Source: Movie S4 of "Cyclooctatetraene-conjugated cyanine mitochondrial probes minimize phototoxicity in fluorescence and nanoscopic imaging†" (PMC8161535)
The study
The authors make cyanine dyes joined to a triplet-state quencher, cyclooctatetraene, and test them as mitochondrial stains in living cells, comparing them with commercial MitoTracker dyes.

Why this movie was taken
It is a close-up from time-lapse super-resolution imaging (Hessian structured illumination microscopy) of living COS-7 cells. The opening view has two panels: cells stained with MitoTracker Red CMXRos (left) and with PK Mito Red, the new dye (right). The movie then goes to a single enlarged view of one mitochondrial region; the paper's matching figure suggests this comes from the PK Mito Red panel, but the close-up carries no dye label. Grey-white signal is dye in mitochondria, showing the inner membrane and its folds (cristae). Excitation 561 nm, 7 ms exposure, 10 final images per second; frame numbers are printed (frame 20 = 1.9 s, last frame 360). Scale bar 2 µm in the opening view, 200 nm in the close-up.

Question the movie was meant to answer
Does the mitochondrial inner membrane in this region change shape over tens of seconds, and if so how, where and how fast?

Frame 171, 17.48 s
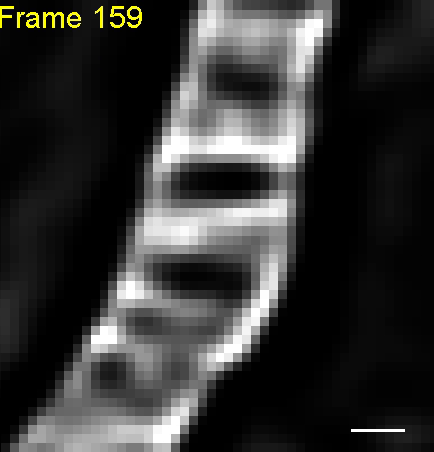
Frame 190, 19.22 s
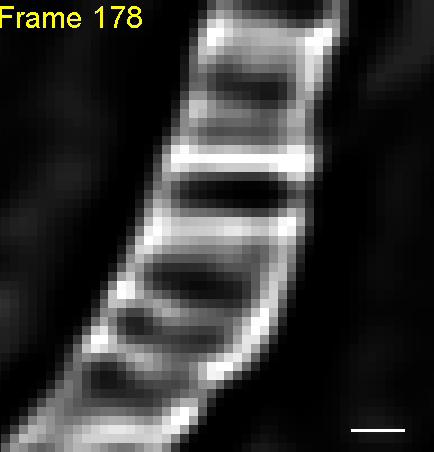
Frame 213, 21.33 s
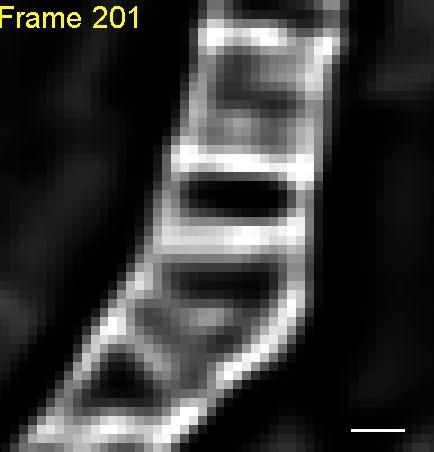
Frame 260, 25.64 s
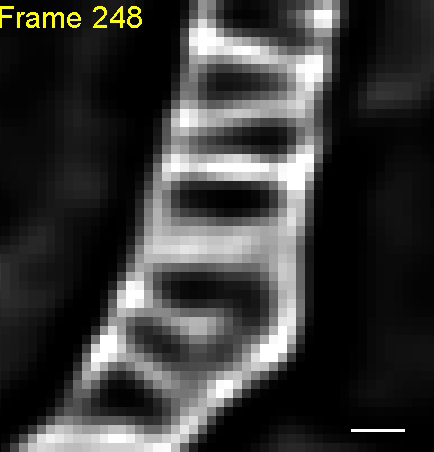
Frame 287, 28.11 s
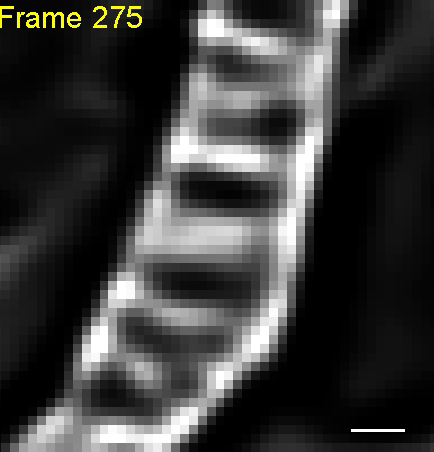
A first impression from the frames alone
Several folds come to share one polarity: connected or filled toward the wall opposite the bulge, free or dark toward the bulging wall. Seen: at the start most cristae span the tubule. From about printed frame 143 the two folds near the kink keep roots on the wall opposite the bulge, while their inner ends stop in mid-matrix. The forked crista often ends short of the bulging wall, with a dark pocket there at 322-346. When the thin crista is slanted or hazy, its dark pocket is also mostly on the bulging-wall side (printed 222-349). Four folds sharing one side is not expected if each tilts at random. Inference: a continuous matrix passage may be opening along one wall because junctions there are weaker or strained. Alternatively, the tubule has rolled so that this edge of every fold is out of focus.

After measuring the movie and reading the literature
Some inner-membrane folds detach from one wall
In one mitochondrion, three of six inner-membrane folds look joined mainly to one wall and a fourth leans weakly the same way, but two lean the opposite way, and a small lean to that same side appears in other mitochondria of the recording, so a special shared polarity at the bulge is not shown.

Three tests that would decide the mechanism cannot be run on this recording: 3D imaging, labelling of junctions, and a test of matrix continuity. What follows concerns dye signal in six folds of one mitochondrion.

The first reader proposed that folds near a bulge become joined only to the opposite wall. I recovered native pixels, straightened the tubule and traced each fold. Three of six folds look clearly weaker at the bulging wall late on, a fourth weakly so, and two lean the other way; the mean is +0.24 with p = 0.19. The upper kink fold really changes: right-only gaps go from 3% to 59% of frames after printed 142. The lower kink fold was already like that before (59% then 66%). The forked fold does dim toward the bulging wall. The thin fold does not fit: its dark pockets lie on alternating sides, as expected from one slanted sheet. Mirrored images gave mirrored scores.

Movie S2 shows the same tubule in full. My first base rate there included failed traces, so I repeated it with limits. Outside the close-up region, 67 of 291 overlapping six-fold windows are at least as lopsided as the close-up mean. Neighbours are not alike. But some results favour the first reader: within the region all 68 lopsided windows lean left, the lean outside grows after printed 142 (41 left against 5 right), and the weak bend correlation is now in the predicted direction.

That left lean is not confined to this bulge. A second PK Mito Red tubule and the MitoTracker tubule show it too, at +0.08 and +0.09. A component common to the recording, such as tilt or an imaging lean, may therefore account for part of the effect. It is unlikely to be the whole story, because the bright fold stays joined to the bulging wall.

I favour ordinary one-ended and oblique cristae moving in a tubule that widens under light, with a small unexplained image-side lean (about 65%). Convex-wall junction loss with a matrix channel is about 8%; neither part of that mechanism is observed.

The source paper discusses protrusions at this spot and does not report fold attachment. One-junction cristae and detachment within seconds are already published with the same kind of microscopy. What could be new is only a same-side arrangement at bends, which needs several kinks in independent cells, bending both left and right, imaged in 3D.

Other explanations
1. Out-of-plane contact, roll or tilt, or an oblique-imaging lean. About 20% as the main cause; about 50% likely to affect individual gaps, which can coexist with the best explanation. For: same-side lean in 3 of 3 tubules, 2D imaging at about 120 nm, gradual widening. Against as a uniform effect: C stays joined at the right throughout.
2. Reconstruction or contrast artefact beside a bright wall. About 7% as main cause. For: right wall near the kink brightens from 165 to about 213 and Enhance Contrast was applied. Against: left wall reaches 195-216; C is unaffected.
3. Junctions lost on the convex wall, opening a matrix passage. About 8%. For: E's change, 68 of 68 lopsided windows and the weak bend correlation. Against: F precedes it, B and C oppose it. Junctions and matrix continuity cannot be seen.
4. Light-driven swelling pulling folds loose. For: field-wide widening and reticular background. Predicts no side by itself; a likely background contributor.

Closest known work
PMC7603527 (opened in passages) is nearest: live Hessian-SIM shows cristae lengthening, shortening and detaching from the boundary membrane in seconds; EM classes them by one, two or no junctions, most having one or two in HeLa or COS-7. Left as new: only the possible same-side arrangement of neighbours at a bend, which is not established here.
PMC7361284 (opened in passages): Mic60 in two opposite bands in Mic10-knockout HeLa, stripes in wild type; rotated or twisted cristae. Two-sided, not one-sided.
PMC10691360 (opened in passages): SIM under photo-oxidation; swelling, crista fluctuation and fusion, focus loss. No sidedness in the passages read.
PMC6712041 (opened in passages): live STED; voids between crista groups usually hold nucleoids, which could explain a dark pocket.

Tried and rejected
Tests not possible here: 3D imaging, MIC60 label, matrix photobleaching, a second kink in an independent cell. Shared polarity of all four named folds: rejected, B fails. Onset near 143 for both kink folds: E only. Handedness of the close-up measure: excluded.
Corrected: a check's S2 base rate (30% of 748 windows) and bend correlation (+0.14) included lost traces (48-61 folds at some times). A first repair crashed. A check, with trace limits, replaces them: 23% outside the region, and the bend correlation changes sign to -0.13. Neighbour clustering had p = 0.03 at one of four first-pass times, not upheld on average. The image-left lean in 3 of 3 tubules is unexplained; in the second PK tubule it reverses at some times (for example -0.28 at file 321). The S2 measure was not mirror-tested.

